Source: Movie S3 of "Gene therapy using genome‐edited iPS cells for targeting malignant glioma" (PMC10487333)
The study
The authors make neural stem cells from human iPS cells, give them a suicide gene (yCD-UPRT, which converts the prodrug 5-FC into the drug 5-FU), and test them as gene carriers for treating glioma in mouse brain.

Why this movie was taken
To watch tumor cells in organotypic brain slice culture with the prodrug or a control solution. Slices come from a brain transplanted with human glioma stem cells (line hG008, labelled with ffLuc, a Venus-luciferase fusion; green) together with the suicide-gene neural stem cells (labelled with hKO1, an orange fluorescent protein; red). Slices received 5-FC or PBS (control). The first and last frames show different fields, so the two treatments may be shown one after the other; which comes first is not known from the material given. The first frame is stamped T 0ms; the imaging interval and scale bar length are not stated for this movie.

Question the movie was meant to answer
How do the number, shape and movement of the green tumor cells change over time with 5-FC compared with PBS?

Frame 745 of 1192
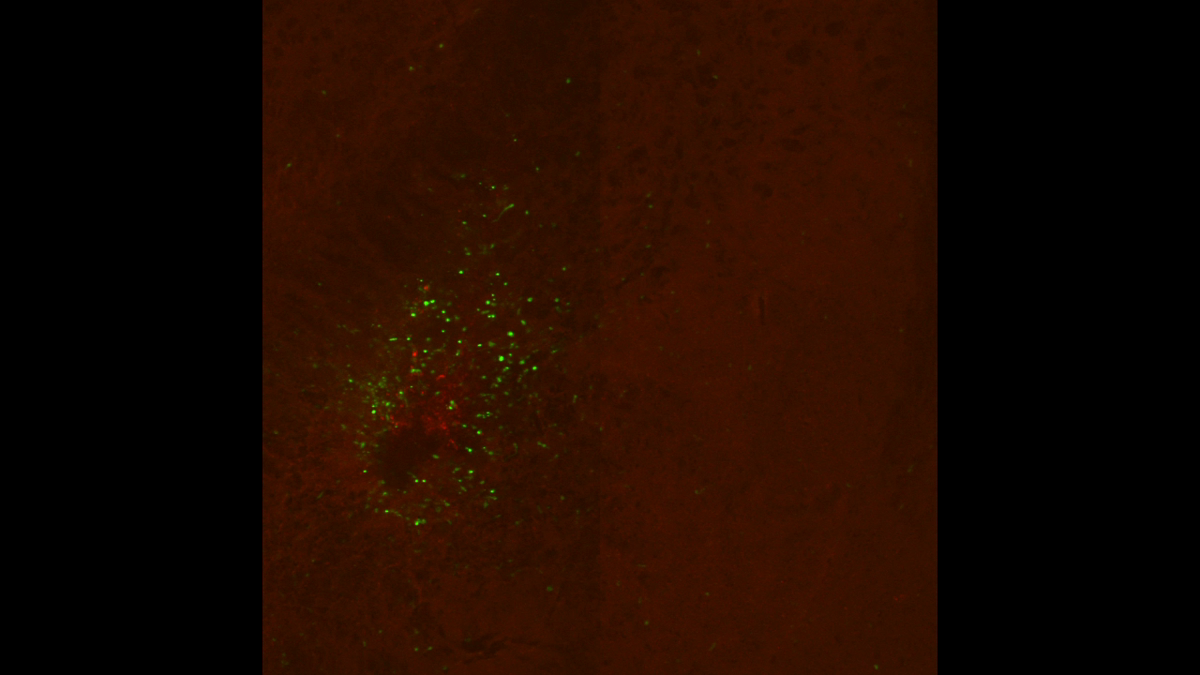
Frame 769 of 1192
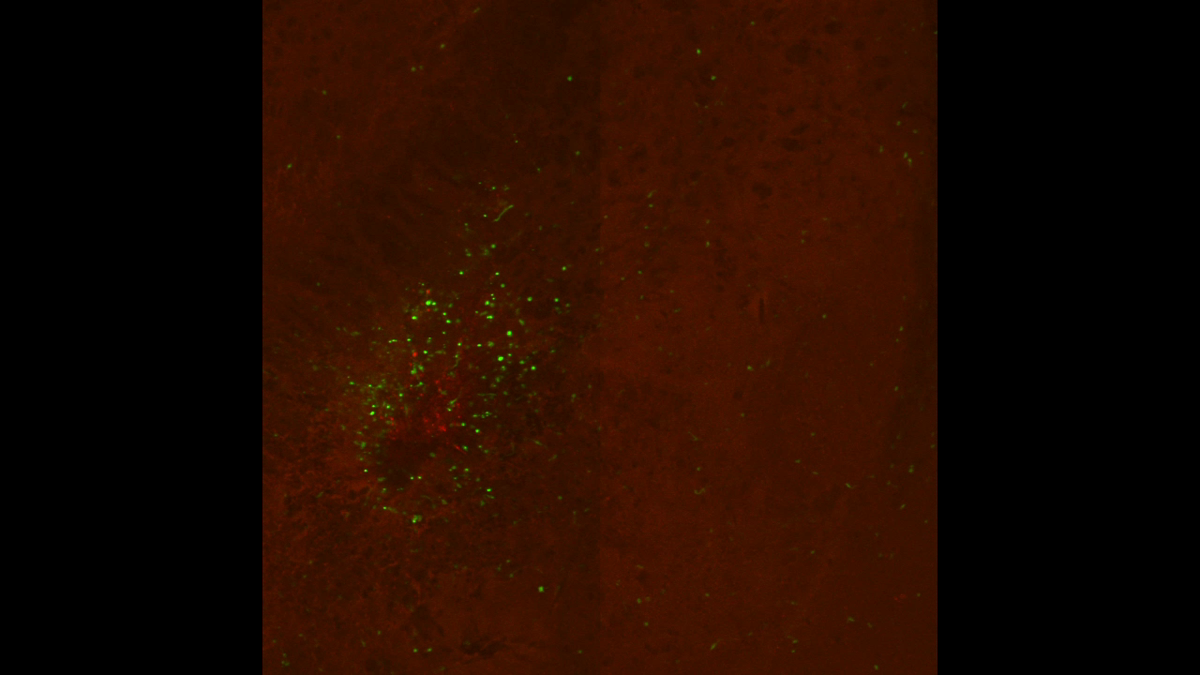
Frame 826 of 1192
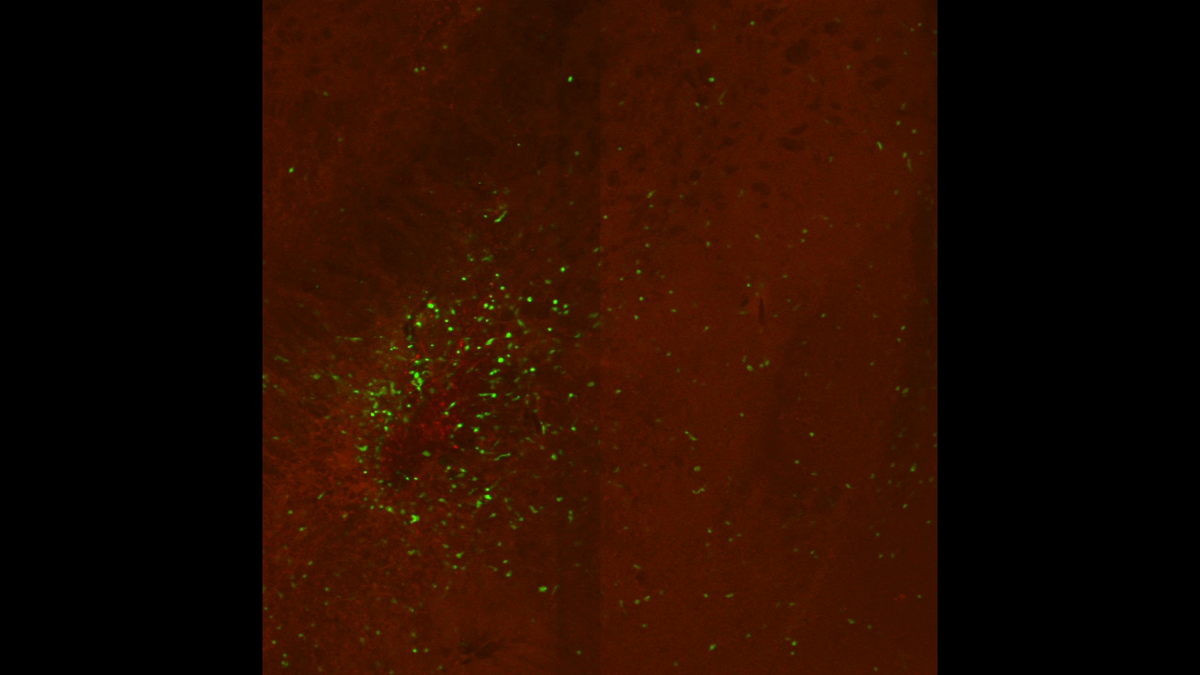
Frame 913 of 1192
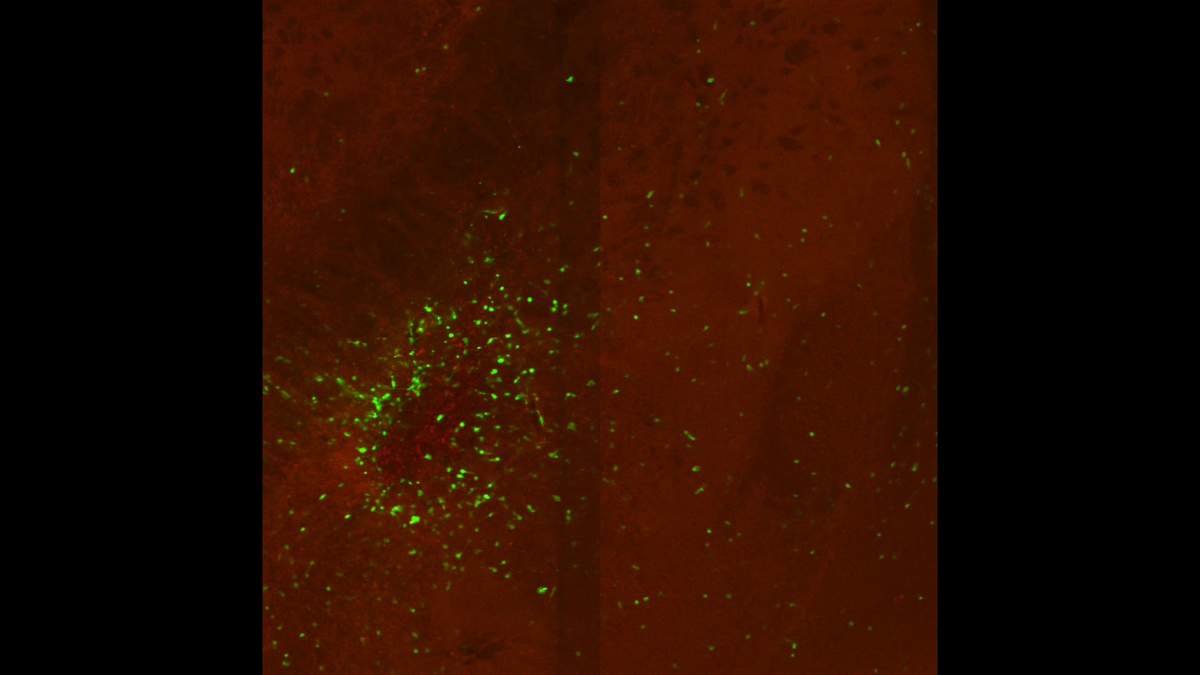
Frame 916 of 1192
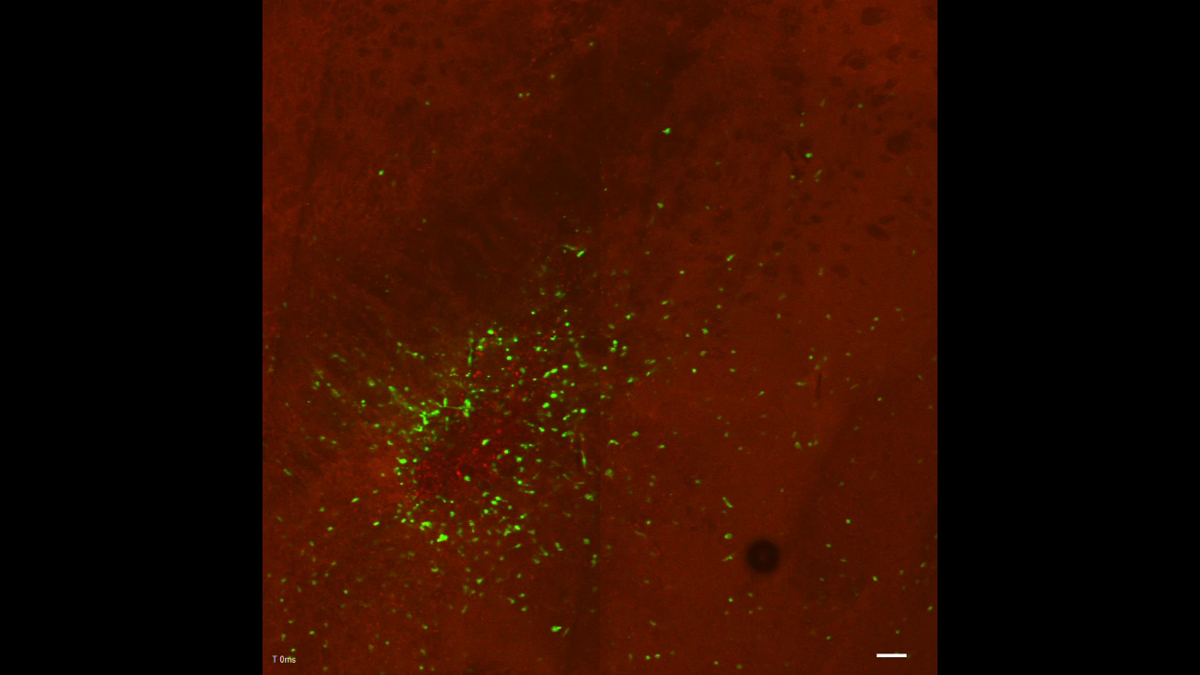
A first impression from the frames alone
Motility arrest is slice-wide, precedes carrier fading, and reaches the carriers' neighbours last. Seen: tumor cells remodel until about 826, then slow. In the notes' measurement, the share moving more than half a cell diameter in about 4 h falls from about 13% to 5% before the reset and to 1-3% after it. Distant cells settle too, cells nearest the carriers settle last, and the clearest hKO1 fading comes after 916. Known: yCD-UPRT converts 5-FC to diffusible 5-FU, so a local source predicts a near-to-far gradient unless the drug equilibrates. Inference: 5-FU may spread through the whole slice and medium quickly, the carriers' neighbours may be protected or start out more motile, or the slice itself may be failing.

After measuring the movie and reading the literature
Tumour cells slowed before the medium-change break
In the single brain slice shown as drug-treated, tumour cells in all parts of the field nearly stopped moving 11 to 18 hours before a break in the recording where the prodrug was probably, but not certainly, added.

What is missing comes first. There is one 5-FC slice and one control slice, no 5-FC slice without carriers, no viability dye, and no mark in the movie for when 5-FC was added. The Fig S7 pictures could not be opened. Cause is therefore untested.

What is seen: in the 5-FC slice the share of tumour cells travelling more than 3 px per 12 movie frames falls from 3.1% to about 0.5% between frames 745 and 865-885, while the 5-FC(-) slice holds at 2.5-3.6%. A measure without cell tracking agrees, and tissue background keeps changing, so frames are not repeated. Movement is not wholly gone; it falls further after the break at 916.

The loss occurs in all four distance bins, with half-fall frames of 821-845 and overlapping intervals. Carrier neighbours stay fastest in absolute terms because they start faster (22% against 1% above 1.5 px). Whether they are truly last is unresolved: distant cells had already lost a third of their displacement in the earliest, dimmest frames. A near-first gradient is not seen. Carrier fading overlaps the arrest and continues long after, so 'precedes carrier fading' is not confirmed.

Timing matters most. Movie S1 is a magnified crop of this movie's 5-FC(-) slice (correlation up to 0.98), and its stamps put the break near 38 h. Movement therefore falls at about 20-27 h, 11-18 h before the break. There both dishes rotate 8-10 degrees with cell patterns preserved, as after brief handling. The Methods say imaging began on Day 47 and that on Day 49 the medium was replaced and 5-FC added. The simplest inference is that the break is that addition, and that the early loss of movement is not a drug effect. In the same laboratory's untreated slices hG008 cells keep dividing over 144 h, so this is not routine.

Several results speak against going further. Green area still grows nearly as in the control up to frame 889 (+29% against +34%), and the large growth difference appears only after the break. The movie thus remains compatible with 5-FC limiting growth, as the paper reports. About 35 h of the stated 140 h is not shown in S1; if it preceded frame one, 5-FC may have been present throughout, and a well-mixed 5-FU pool would fit. I put movement loss before 5-FC at about 60%.

The in vivo results (Fig 3) are unaffected. Raw timestamps, replicate slices, 5-FC without carriers and a viability dye would decide it.

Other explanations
1) 5-FC present from the first frame, 5-FU equilibrating through slice and medium and stopping cells after ~20-27 h (~30-35%). For: title card marks the whole clip 5-FC(+); ~35 h is unaccounted for; overlapping half-times; carriers fade too. Against: Methods place 5-FC at a medium change two days into imaging, and the only visible handling is the break.
2) Local near-to-far bystander gradient (<5%): near cells do not fall first in any measure.
3) Far-first slowing, with carrier neighbours protected or better supplied (~10%, can combine with the main reading): the farthest cells lose a third of their displacement by 785-825 while the nearest lose none; against, half-times from then on overlap and the earliest frames are dim.
4) Artefact of focus, brightening, drift or repeated frames (~5%): brightening inflates early apparent movement in both slices (control median also falls 1.04 -> 0.50 px), but the >3 px share stays level in the control only. Partial defocus not excluded.
5) The two slices differ from the outset (403 against 257 spots), although initial >3 px share is equal, 3.2% and 3.1%: a difference between slices cannot be excluded with one per arm.

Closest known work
Nearest: PMC6503361 (opened), same line and slice system without drug, 20-min imaging for 144 h; hG008 cells divide several times through it, so a stall near 20-27 h is not the usual course. It measures speed from 48 to 86 h, a 38-h span like this movie's first segment, which leaves open that earlier hours are not shown here. 
PMC10487333 (source, opened in passages): same slice; reports growth inhibition and distant killing after 5-FC, not the timing of movement loss. 
PMC5673912 (opened in passages): glioma slice drug assays; warns that low slice viability can give false positives; no 5-FC carriers. 
PMC10267696 (opened in passages): same yCD-UPRT cells in brain injury; no slice arrest in the passages read. 
Other search hits were judged by title and opening only. Left as new: only the timing of movement loss relative to the break in this one slice, and its lack of a near-first order.

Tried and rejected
Rejected: repeated frames as the cause; near-to-far arrest order; Movie S1 as an independent control. Withdrawn on re-check: that tumour number and area stopped growing before the break; matched windows show near-control area growth. Pure-shift alignment across the reset failed (correlations 0.25-0.44) because the field rotates; an affine fit with 51 of 102 and 48 of 121 blocks as inliers succeeded. The control's first-segment carrier core in a check was off-centre and is not used. Carrier-motion correlations are noisy (0.12-0.61 before the break) and carry no claim. Arrest time per cell could not be fitted, since distant cells barely move at the start.

